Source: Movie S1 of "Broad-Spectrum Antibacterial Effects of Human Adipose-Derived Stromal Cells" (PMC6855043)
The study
The authors bring human adipose-derived stromal cells (ASCs), cultured from donors' subcutaneous fat, into contact with a panel of gram-positive and gram-negative bacteria, and examine how the bacteria and the cells behave.

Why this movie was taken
To follow live bacteria and ASCs sharing a culture, beside a culture of bacteria alone. Left panel, labelled "Sg only": Streptococcus sanguinis without ASCs. Right panel, labelled "Sg + ASCs": the same species added to ASCs grown to about 70% confluence, at a 1:100 multiplicity of infection. Green: bacteria, stained before filming with the carboxyfluorescein dye CFDA-SE (CFSE). Red: ASCs, stained before infection with CellTrace Far Red. Overlap of green and red appears yellow. Spinning-disk confocal time-lapse over 14 h; the last frame is marked 14h in both panels. The frame interval is not stated and no scale bar is visible in the frames supplied.

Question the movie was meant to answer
How do the bacteria and the ASCs behave over time when cultured together, and how does this compare with bacteria alone?

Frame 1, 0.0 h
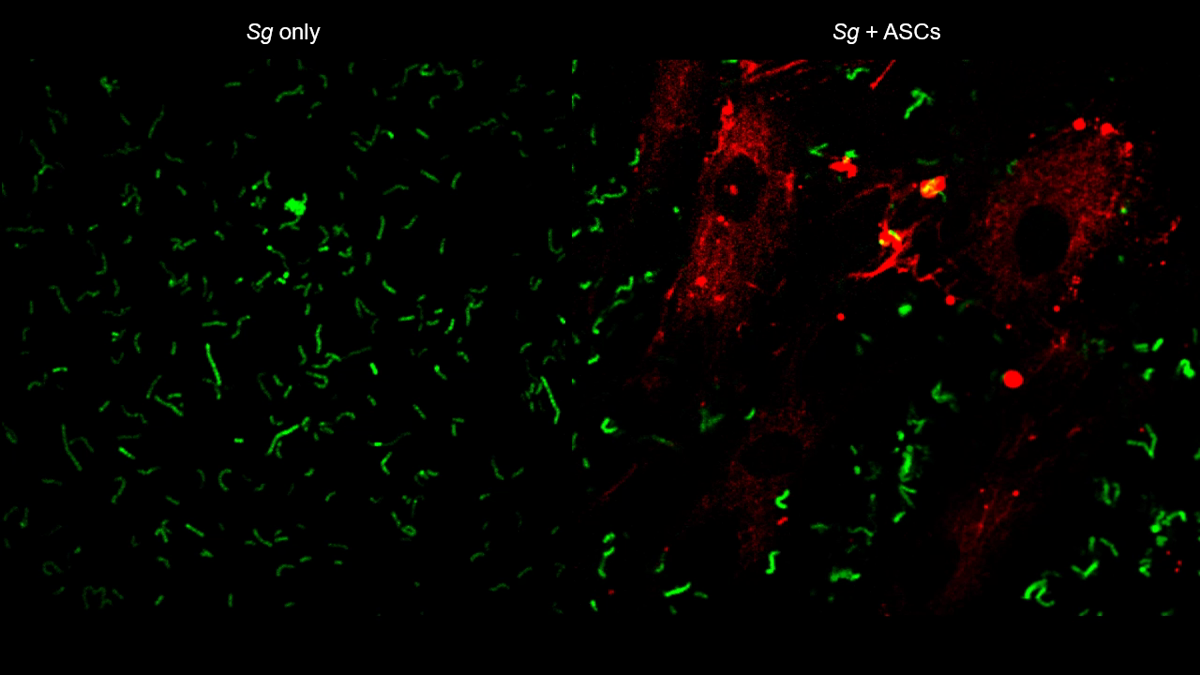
Two living partners share this culture. Streptococcus sanguinis, a gram-positive oral coccus, divides along one axis and its daughters stay joined, so it grows as chains. ASCs are adherent, fibroblast-like stromal cells that spread on the substrate; stromal cells of this kind can take up particles and, in other work, secrete antimicrobial peptides. The experiment asks whether the bacteria multiply freely around the ASCs, bind or enter them, are restrained by them, or harm them. CFSE is bound covalently to bacterial protein and shared out at each division, so dimming can mean growth as well as dye loss, and unlabelled descendants may go unseen.

At the start, the bacteria alone are mostly separate short chains, with one compact clump. Beside them, the ASCs are flat and well spread, with cytoplasmic CellTrace around dark nuclei and brighter puncta that are probably vesicles, so they look largely intact. Most bacteria lie in the spaces between ASCs. The clearest overlap is on branched, intensely labelled material between two cells, perhaps retraction fibres or debris from a damaged cell, where a few bacteria seem already attached. Overlap alone cannot separate sticking from uptake, and the bacteria look larger here, so the panels may differ in magnification and density should not be compared directly.

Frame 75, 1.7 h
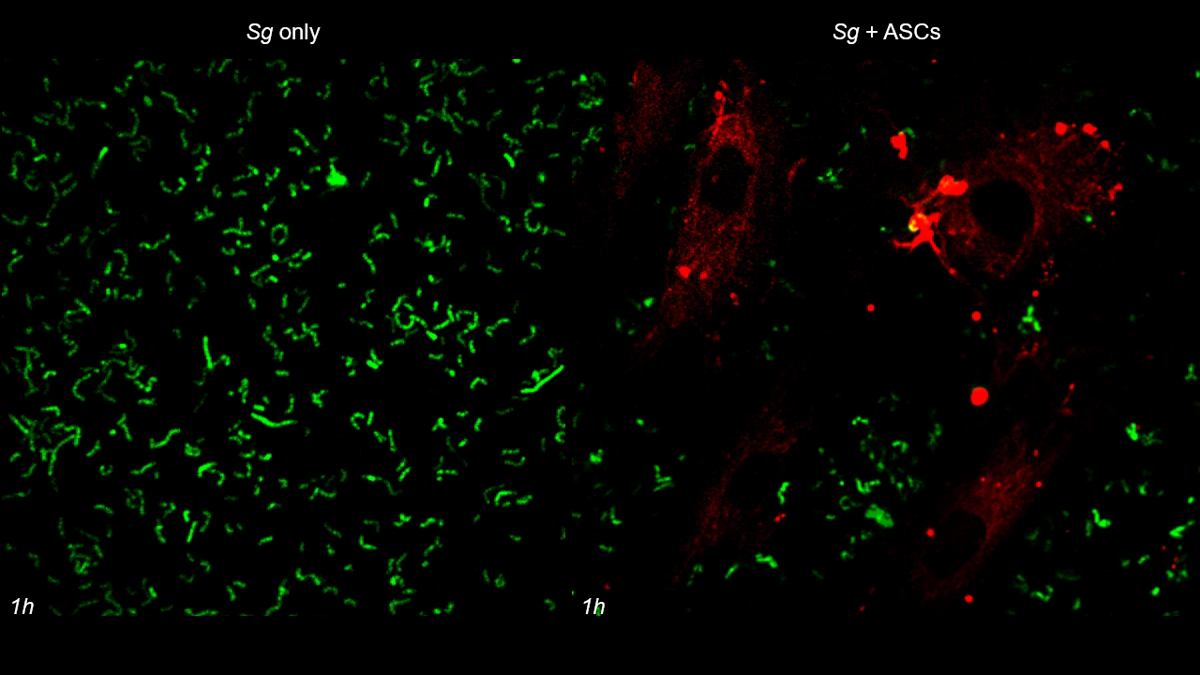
By the 1 h stamp, the bacteria alone are probably growing: more labelled cocci fill the plane, and their chains look more curved and beaded, as expected when new septa divide a chain. However, growth alone should dilute CFSE, yet these chains look brighter, so settling into the focal plane probably adds to the rise. Beside the ASCs, free bacteria show no comparable increase, and many become dimmer, shorter pieces. That fits restraint by the ASCs, but also dye dilution, fragmentation or loss of focus.

The ASCs stay spread, with no sign of injury. One ASC advances, its nucleus and leading margin closing on the branched material until they touch. That material also shifts toward the cell and its processes shorten and re-extend, so it may be tethered to the ASC or be part of a living cell rather than inert debris. One bacterial signal persists on it, while that on the neighbouring rounded body fades, perhaps through degradation, dye loss or movement out of focus. Uptake remains unproven.

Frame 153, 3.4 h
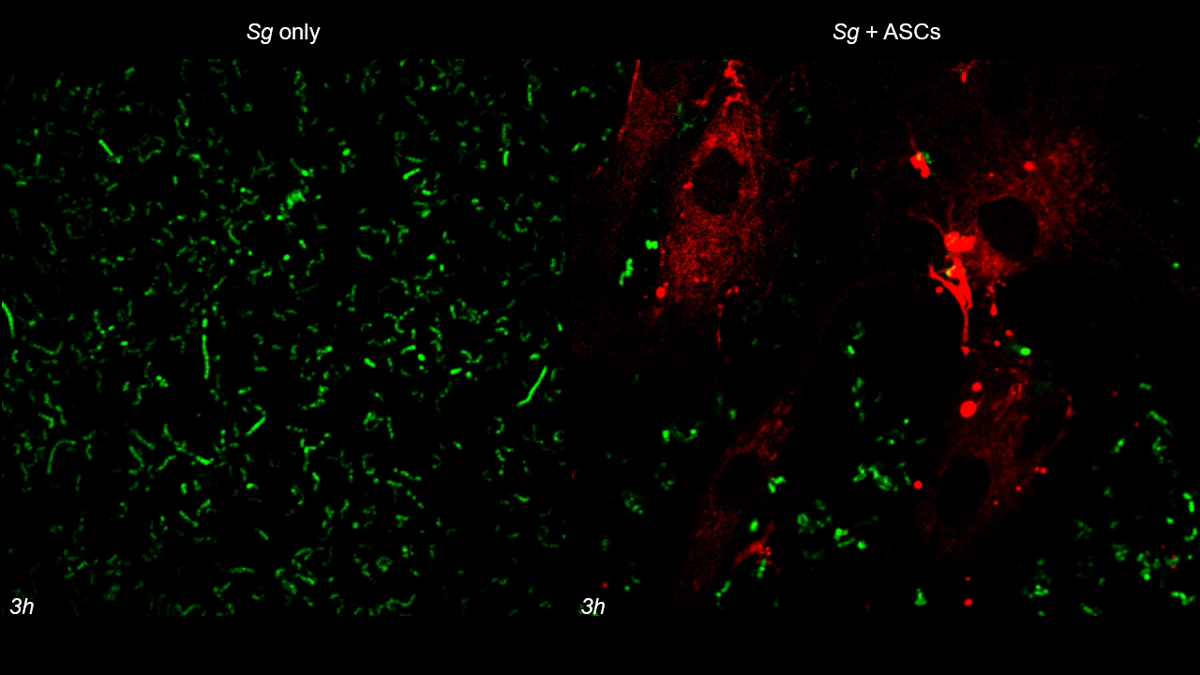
The bacteria alone have shifted from bright, curved chains to mostly dimmer, shorter pieces, while a few long chains stay bright and in place. Division with CFSE dilution, alongside non-dividing or slower chains that keep their dye, would give this mix, although bleaching and focus may contribute. Because similar dimming and shortening now occurs without ASCs, the earlier hint of restraint is weaker. Beside the ASCs, bacteria still gather in small groups between the lower cells, but they thin out around the upper ASCs.

The ASCs remain spread. The branched structure extends a process past the neighbouring ASC until its tip bead reaches a larger rounded body, then the process shortens and thickens while new fine processes fan out behind. Such remodelling favours living, probably cytoskeleton-driven protrusions over inert debris. It keeps one bacterial signal as it moves, suggesting firm attachment or uptake. The rounded body that was losing its bacterial signal is drawn into the structure by about 2 h and the signal does not return, although the body itself stays brightly labelled; breakdown or dye loss therefore looks likelier than focus. A smaller, separate body above still has its own bacterium attached. Bacteria newly meet a bright patch at the lower-left ASC's edge; entry remains unproven.

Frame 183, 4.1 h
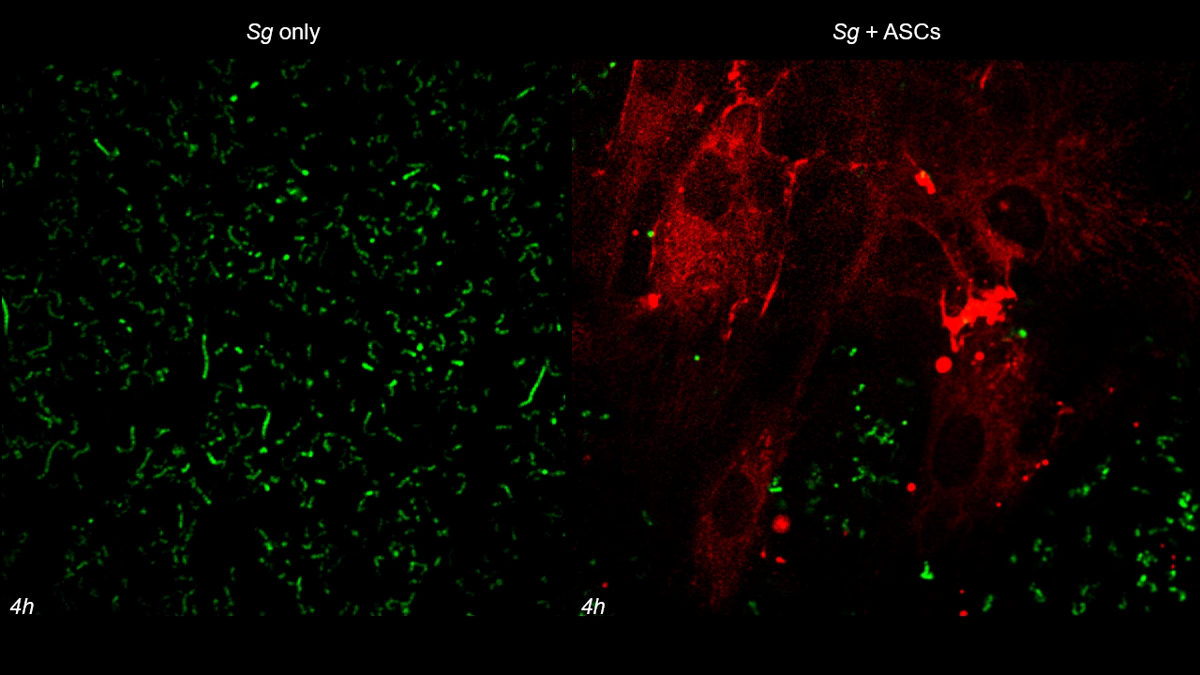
The ASCs now show thin, fibrous margins that bridge to neighbouring cells, while their nuclei look less hollow. This gradual change across several cells probably reflects focus moving toward the substrate more than sudden spreading. It also corrects my earlier picture: some supposedly empty space between ASCs is covered by thin cytoplasm, so bacteria there may have lain over cells. Their loss around the upper and left ASCs could mean uptake, detachment or simply leaving focus; many persist in the lower gaps, so general killing is not supported.

The branched structure draws its long process into a broad, irregular mass against the lower ASC, while a trailing strand stays tethered, consistent with contractile remodelling. Its bacterial signal fades to a trace, leaving degradation, dye loss and focus all possible. The bright patch on the lower-left ASC rounds into a separate body, perhaps a retracting bleb. Bacteria alone change little, with the same long chains still bright.

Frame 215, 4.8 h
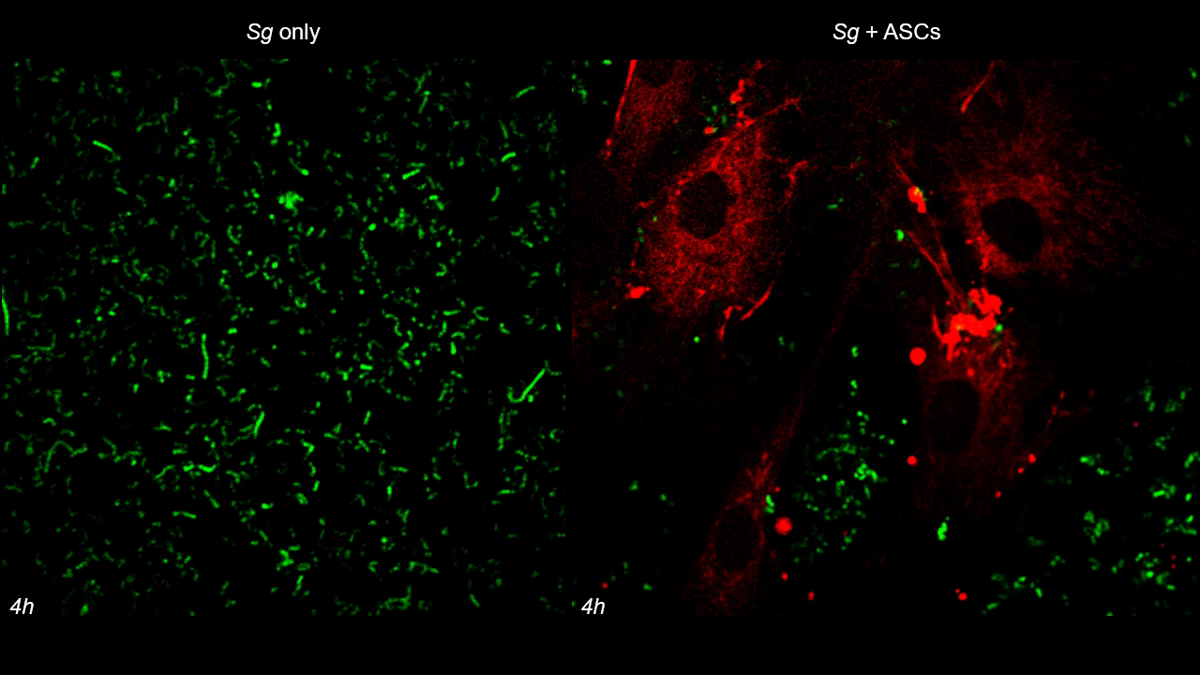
Bacteria reappear around the upper ASC and in the space beside the branched structure, mostly in the last part of the interval, while the thin cytoplasmic sheets fade and the nuclei sharpen together. This is best explained by focus rising off the substrate, so the earlier loss of bacteria there was probably largely a focus effect rather than uptake or killing. Labelled cocci also become more numerous in the gap between the two lower ASCs, but most of that rise comes in one step near 4.4 h, when bacteria alone also brighten. A shared focus or signal change therefore explains more of it than growth, and restraint by the ASCs is not evident.

The branched structure stays anchored on the lower ASC and becomes slightly more compact, with paired strands under apparent tension toward the small body above. That body keeps its bacterial overlap, and a bacterium now lies at a strand tip, which suggests adhesion; entry remains unproven. The ASCs show no collapse.

Among bacteria alone, the clump present since the start brightens again after nearly fading from view, which is a return to focus rather than growth, while one long chain becomes kinked.

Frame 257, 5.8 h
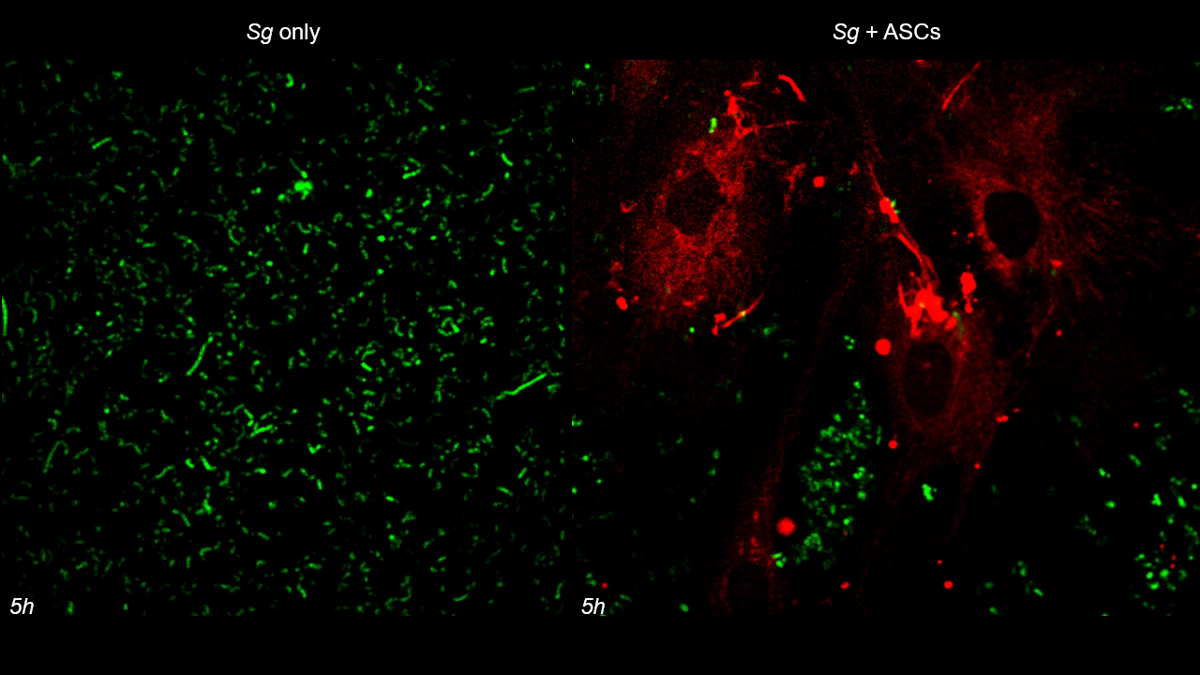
S. sanguinis between the two lower ASCs forms a longer, more clearly bounded patch, but it is probably being rearranged more than growing. The patch lengthens along the gap, while its labelled cocci, after a brief peak near 5.4 h, end about as numerous as they began, at roughly 60 to 65. Bacteria around the upper ASC brighten as that cell dims, then fade as it recovers, the signature of focus shifts; the patch persists throughout. The ASCs do not visibly clear it. Bacteria alone change little.

The lower ASC migrates, its nucleus moving toward the branched structure with no sign of collapse. That structure gathers its paired strands into one tighter bundle, while a lobe of its main mass rounds up and largely separates. This suggests contraction with blebbing or fragmentation, perhaps of a stressed cell or a retracting process. Its upper body keeps its bacteria through this remodelling, strengthening the case for firm attachment, but they sit mainly along its edge, so uptake remains unproven. One bacterium newly overlaps a process at the upper-left ASC's lower margin, possibly early contact.

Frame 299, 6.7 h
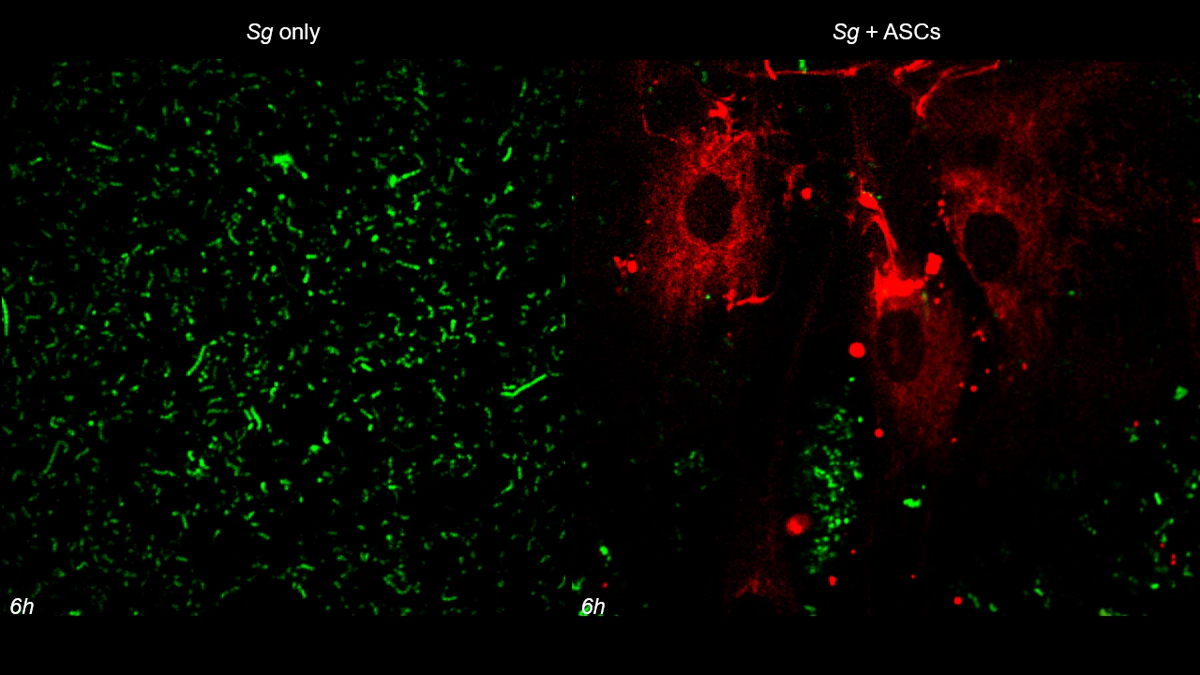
The ASCs keep migrating and remodelling, with no visible collapse. The lower ASC's nucleus continues toward the branched structure, while the upper-right ASC's nucleus shifts toward this neighbour and a sharp edge develops between the two cells. The branched structure gradually contracts: its knobs merge into a compact wedge capping the lower ASC, and its strands form a thicker cord. The separated lobe remains distinct, so fragmentation alone does not explain the remodelling; tension along the cord and cytoskeletal contraction probably contribute. A thick, CellTrace-labelled process, probably from a cell outside the field, also enters above the upper ASCs and stretches across the gap between them.

Bacteria hold to the cord's upper body for most of the interval, then fade to a trace at the end, which could reflect detachment, focus or dye loss. The apparent contact at the upper-left ASC's process was lost almost at once, so it was not stable attachment. The patch between the lower ASCs keeps about the same number of labelled cocci but becomes about a third narrower, so movement of the neighbouring ASCs is probably compacting it, though focus could also matter. Clearance is not evident. Bacteria alone change little.

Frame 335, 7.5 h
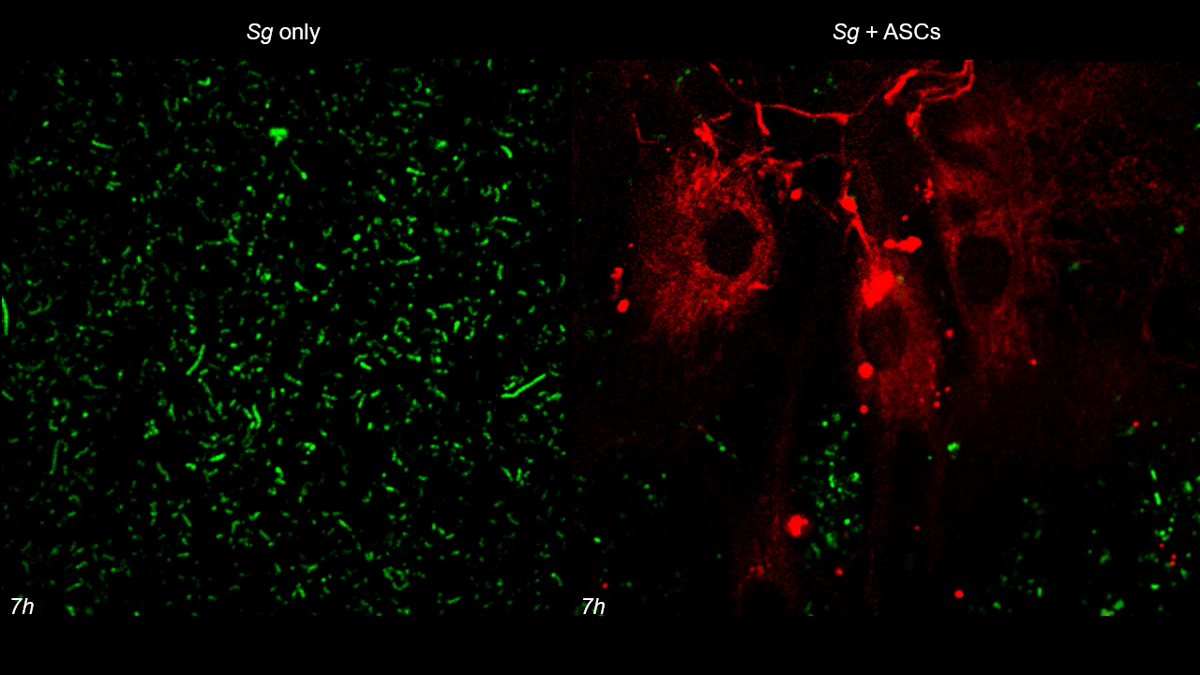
The ASCs are still motile and remodelling, with no collapse after about 7 h. The upper-left ASC's nucleus advances toward its inner margin, that margin becomes smoother, and the bright process beneath the cell shortens, consistent with retraction of a protrusion as the cell moves. The lower ASC's nucleus shifts slightly the other way. On top of it, the branched structure's wedge contracts into a compact mass and its cord thins. The separate lobe is briefly joined to the wedge by a beaded bridge, then elongates as the link breaks, so my earlier view of it as separated was too firm. Overhead, the thick process moves further in and now spans from above the upper-left ASC to the upper-right one, with a short side branch.

Bacteria on the cord's upper body briefly return before fading, so adhesion there is not shown to last. One bacterial signal beside the wedge travels with the lower ASC for most of the interval; it is attached or perhaps internalised.

The patch between the lower ASCs loses nearly half of its labelled cocci. Thin ASC sheets appear at the same time, so a focal shift toward the substrate may explain this as well as dispersal or clearance. Bacteria alone rise slightly in number.

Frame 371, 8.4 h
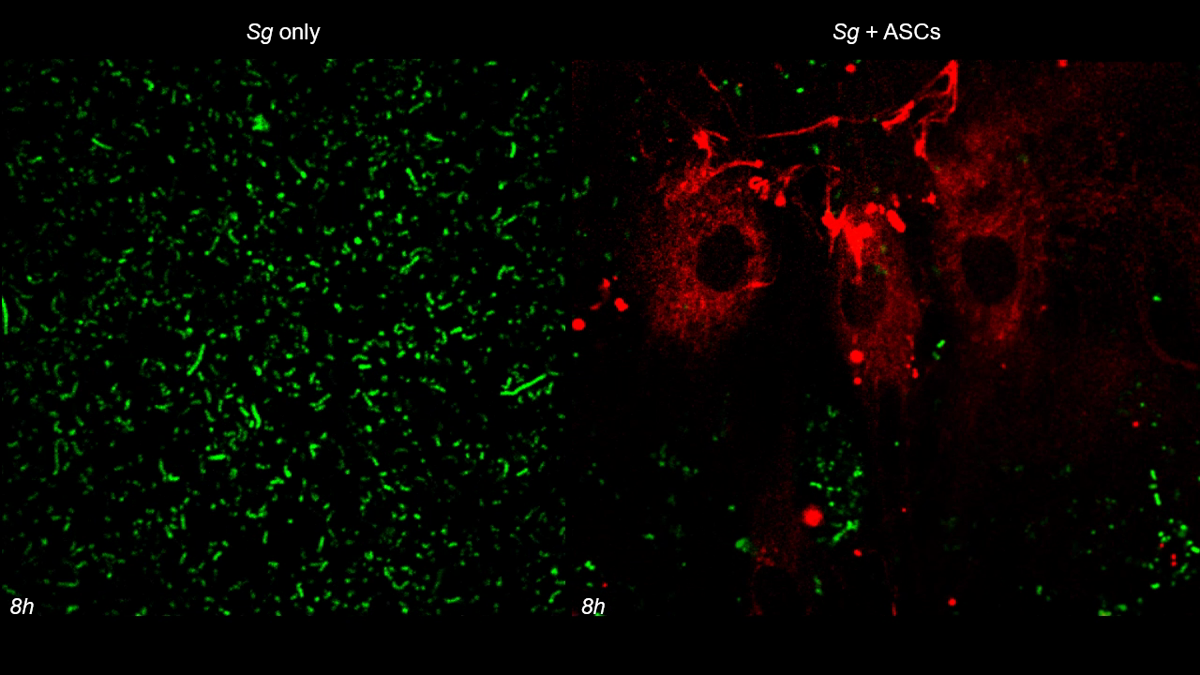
The lower ASC continues to move toward the branched structure, and its nucleus follows without any sign of collapse. That structure contracts strongly. Its cord shortens steadily until the upper body meets the wedge, the wedge draws a short spike over the nucleus, and the neighbouring lobe is pulled in and splits into beads. Shared traction between the cell and its attached strands would explain this, with actomyosin probably supplying the force. Beside the upper-left ASC, a short branch comes off the overhead strand early on and stays curled, as a stretched process would recoil when its anchor releases.

The faint bacterial signal beside the wedge still travels with the lower ASC, which favours attachment or internalisation. A brighter bacterial group moves up along that cell's flank faster than its nucleus, perhaps carried by a thin, retracting margin.

The patch between the lower ASCs persists and is brighter at its lower end as the thin sheets fade, but its labelled cocci stay at little more than half their number at 6.7 h. Focus alone therefore does not account for the thinning; dispersal, dye loss or removal by ASCs could contribute. Bacteria alone continue a slow rise.

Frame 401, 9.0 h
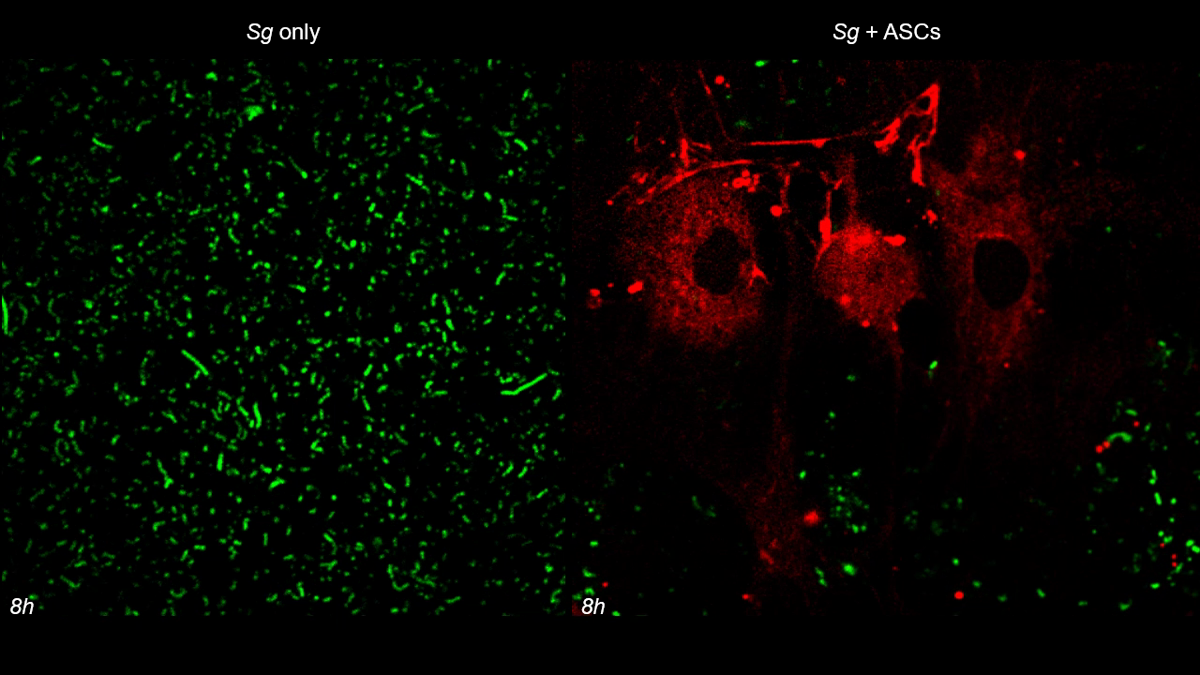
The lower ASC, which carries the branched structure, is probably entering mitosis. It keeps an elongated shape and a visible nucleus until about 8.8 h, then shortens into a rounder body within roughly 0.2 h. Its lower end withdraws along a thin tail, as expected for a retraction fibre that still holds the substrate. CellTrace now fills the area where the nucleus was, consistent with nuclear envelope breakdown mixing cytoplasm with nuclear contents. Thin, substrate-level fibres appear at the same time, so focus has probably dropped, but the neighbouring nuclei stay sharp, so focus alone is a poor explanation. Injury-driven rounding remains possible; a division into two daughters would settle it.

The wedge loses its spike and much of its bulk while its cord stays anchored. The faint bacterial signal over the cell disappears, and its fate is unclear. The brighter flank bacteria stay put as the margin withdraws, which weakens my idea that the cell carried them. The bacterial patch thins again, probably from focus. Bacteria alone change little.

